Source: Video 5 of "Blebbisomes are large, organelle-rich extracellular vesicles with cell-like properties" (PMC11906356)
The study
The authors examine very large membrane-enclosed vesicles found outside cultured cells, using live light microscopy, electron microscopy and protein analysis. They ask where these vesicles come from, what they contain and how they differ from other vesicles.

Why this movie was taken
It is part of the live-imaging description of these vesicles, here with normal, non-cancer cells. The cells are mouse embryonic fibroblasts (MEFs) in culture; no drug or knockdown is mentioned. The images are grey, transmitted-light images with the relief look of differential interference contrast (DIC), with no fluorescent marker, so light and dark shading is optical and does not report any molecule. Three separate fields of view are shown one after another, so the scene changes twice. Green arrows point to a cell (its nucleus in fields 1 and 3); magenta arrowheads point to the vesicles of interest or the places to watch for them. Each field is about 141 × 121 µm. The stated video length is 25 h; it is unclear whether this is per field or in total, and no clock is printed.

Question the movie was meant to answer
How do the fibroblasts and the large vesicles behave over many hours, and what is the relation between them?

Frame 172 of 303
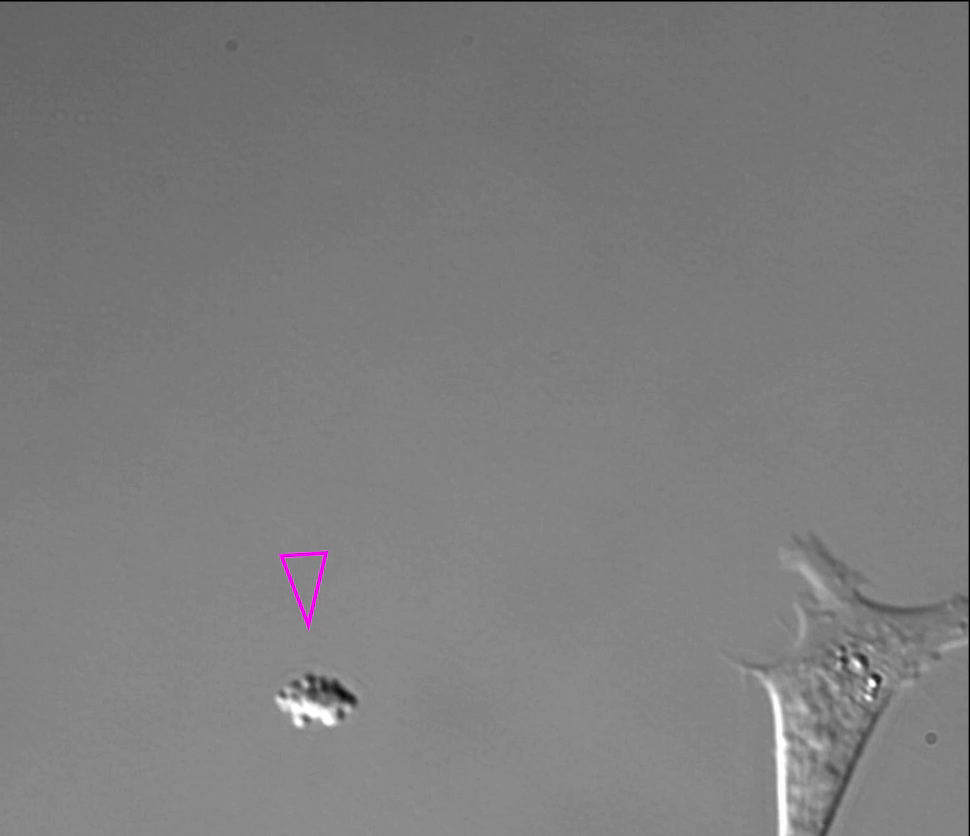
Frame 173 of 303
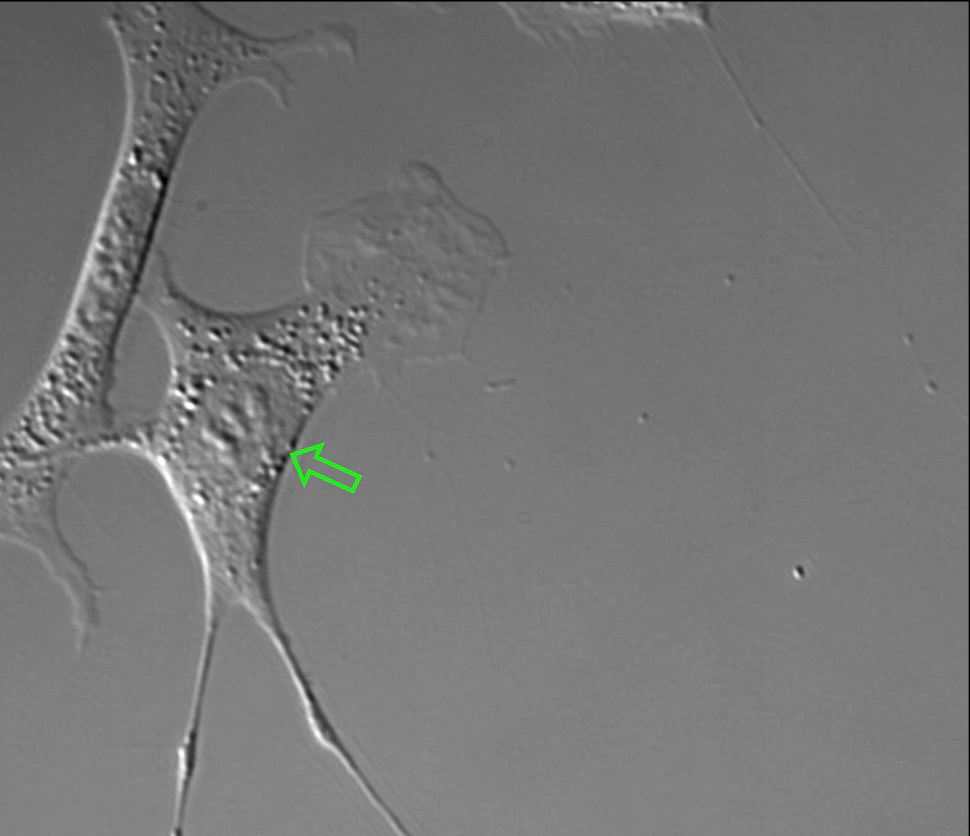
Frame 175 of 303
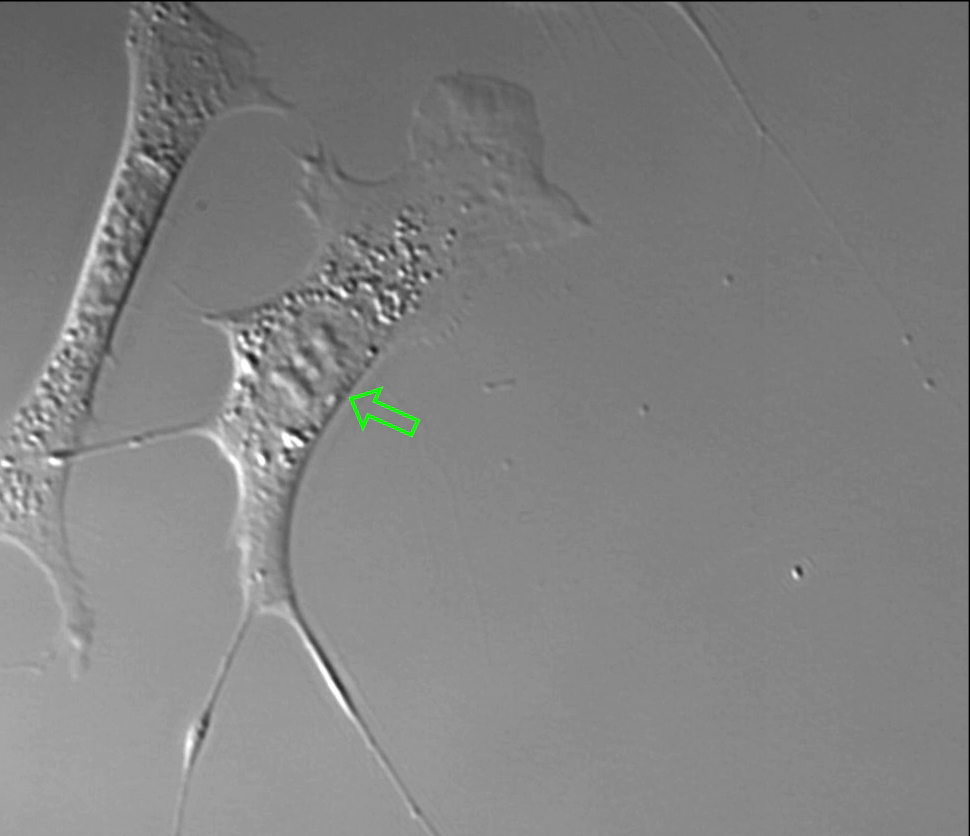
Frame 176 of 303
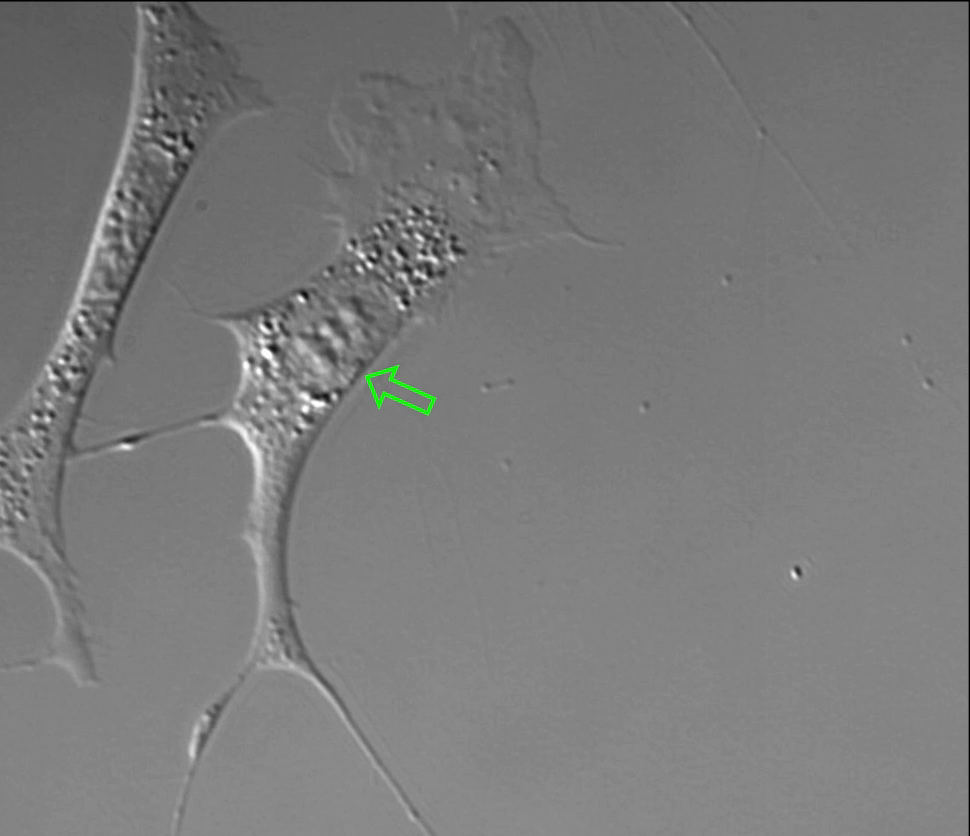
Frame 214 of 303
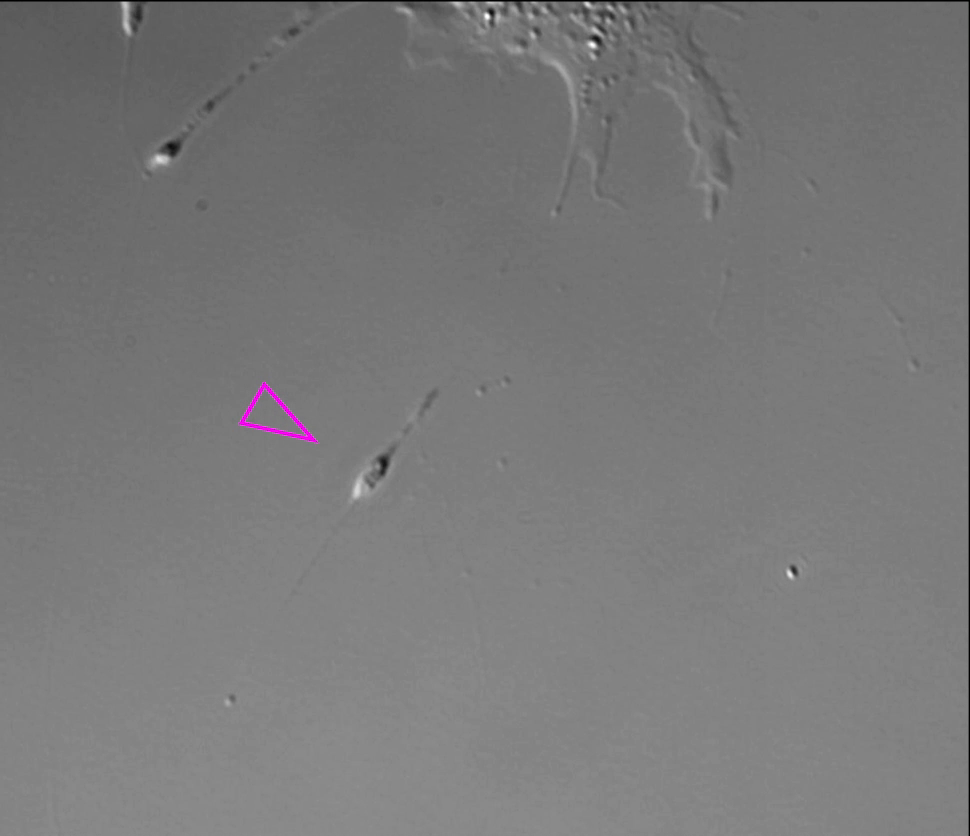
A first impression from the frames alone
The large vesicle is assembled by a travelling bead joining a second swelling on the tail. Seen: a small bead at the tail tip slides more than 20 µm cellward along a thread that stays behind. At frame 199 it lies next to a larger granular spindle, and by frame 208 only one body is present, of about 7-8 µm. The thread to the cell then thins and is lost. Inference: vesicle size may be set by merging of pearls along a tensed tube, rather than by simple pinching of the tip. This could explain bodies larger than typical retraction-fibre vesicles. In field 1 a smaller bead also slides cellward along its fibre, so the behaviour may recur.

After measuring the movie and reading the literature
Vesicle pieces can join before or after release
In one filmed mouse fibroblast a small knob at the tip of a retracting tail catches up with a bigger swelling to make the vesicle left behind, and in another field two small vesicles already left behind by one cell join into a single body.

Counts first. Of five vesicle-formation events viewed (field 3, two in field 1, Videos 4 and 6), one shows a separate swelling joining before release. One close pair of released bodies joined afterwards. No marker tests fusion or tension. Merging therefore cannot be called the general way vesicle size is set.

When a fibroblast pulls in its tail, some cytoplasm stays behind. The source paper describes one attached piece, linked by a nanotube until it is cut. In field 3 the piece has two parts. A knob at the tail tip moves 19.4 um cellward from frame 191 to 201, keeping about 12 um2 in area and leaving a thread behind. The draining tail meanwhile leaves a granular spindle of 35-37 um2. They are separate at 201 and one body from 202. The thread to the cell breaks at about 213-214. Drift and splices are excluded.

Plain contrast proved a poor volume measure, since it rises on rounding alone. A linear moment of the DIC signal, independent of shape, gives 90 for the bead plus 469 for the spindle, 559 in all, and 555 after joining. The bead is thus only about 16% of the vesicle, and this gain is close to the measure's own drift (up to 644 late in the movie with no join). The result fits addition but does not prove it alone. The kymograph suggests that the bead is the retracting tail tip, not a pearl on an intact tube. Pooling inside one tail tube is inferred.

Field 1 gives the stronger sum. Two bodies on neighbouring fibres of one cell are separate at 46-55 (moments 140 and 73, sum 212). A thread is seen between them at 54. They form a rod at 56-67 (229) and a lobed body at 68-80 (237), clearly more than the larger body alone. They may be fused or only adhering. Earlier in field 1 a larger proximal swelling (139 at frame 30) did not join the distal body, which stayed at 115-119: evidence against obligatory merging.

Other movies gave no repeat. In Video 6 a bead stays apart on the tube until it is lost, Video 4 shows one tail end rounding, and two migrasomes in Video 12 stay apart. The paper plots one blebbisome per retraction; Extended Data Figs 2 and 3 do not show this process. Coalescing puncta on retraction fibres are known for migrasomes (PMC9950420). This is a new case of a known kind.

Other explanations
1. Adhesion or overlap with separate compartments (0.2). Against: one outline, shared shape changes, no later separation. DIC cannot exclude an internal septum.
2. Bead lost while the spindle keeps its volume (0.07). Against: the bead does not fade to 201 and the summed moment is kept. For: the bead share is near the drift.
3. Pearl sliding on an intact tensed tube (0.25, an alternative for the cause, not for the join). For: small beads on the thinning thread. Against: the bead follows the tail end on the kymograph. Tension not measured.
4. Simple retention of one attached tail piece, the paper's model. It fits field 1 body B, Videos 4 and 6, and the larger part of the field 3 vesicle. Scission of the thread still releases the vesicle, so joining adds to this model and does not replace it.
5. Drift, focus or edit (<0.02). Excluded by static debris and frame differences.

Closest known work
PMC9950420 (opened, passages; nearest): puncta move along retraction fibres, coalesce, bulge into swellings and mature into migrasomes. Same: moving accumulations join on a fibre. Left as new: joining of micrometre-size tail remnants during formation of a blebbisome (1 event), and joining of two bodies after release (1 pair).
PMC7617726 (opened, passages): review of tension-driven pearling in a biomimetic tube; no merging of swellings in the passages returned.
PMC11906356 (opened, source): single-retraction model.
PMC12540046 (opened, passages): commentary; blebbisomes emerge one at a time, no merging in the passages read.
PMC6334941, PMC7018976, PMC12905855 (abstract openings only): solid bodies moving in membrane tethers; beaded nanotube model; review of large EVs.

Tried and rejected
Summed absolute DIC contrast was used first and then rejected as a volume measure, because it changes with rounding alone. Replaced by the linear first moment, whose shape control is field 1: it stays at 229-237 while the rod becomes a blob, although area falls from about 35 to 22 um2. Spheroid volumes rejected as shape-dependent. My earlier statement that several field 1 beads gathered into one body is narrowed: the proximal swelling did not join. Bead area not used at frames 197, 198 and 200, where segmentation merges it with neighbours. The straight-line kymograph cuts part of the bowed tail, so tracking used 2D segmentation. Two scripts failed and were rerun. Searches in checks gave no match for blebbisome joining.

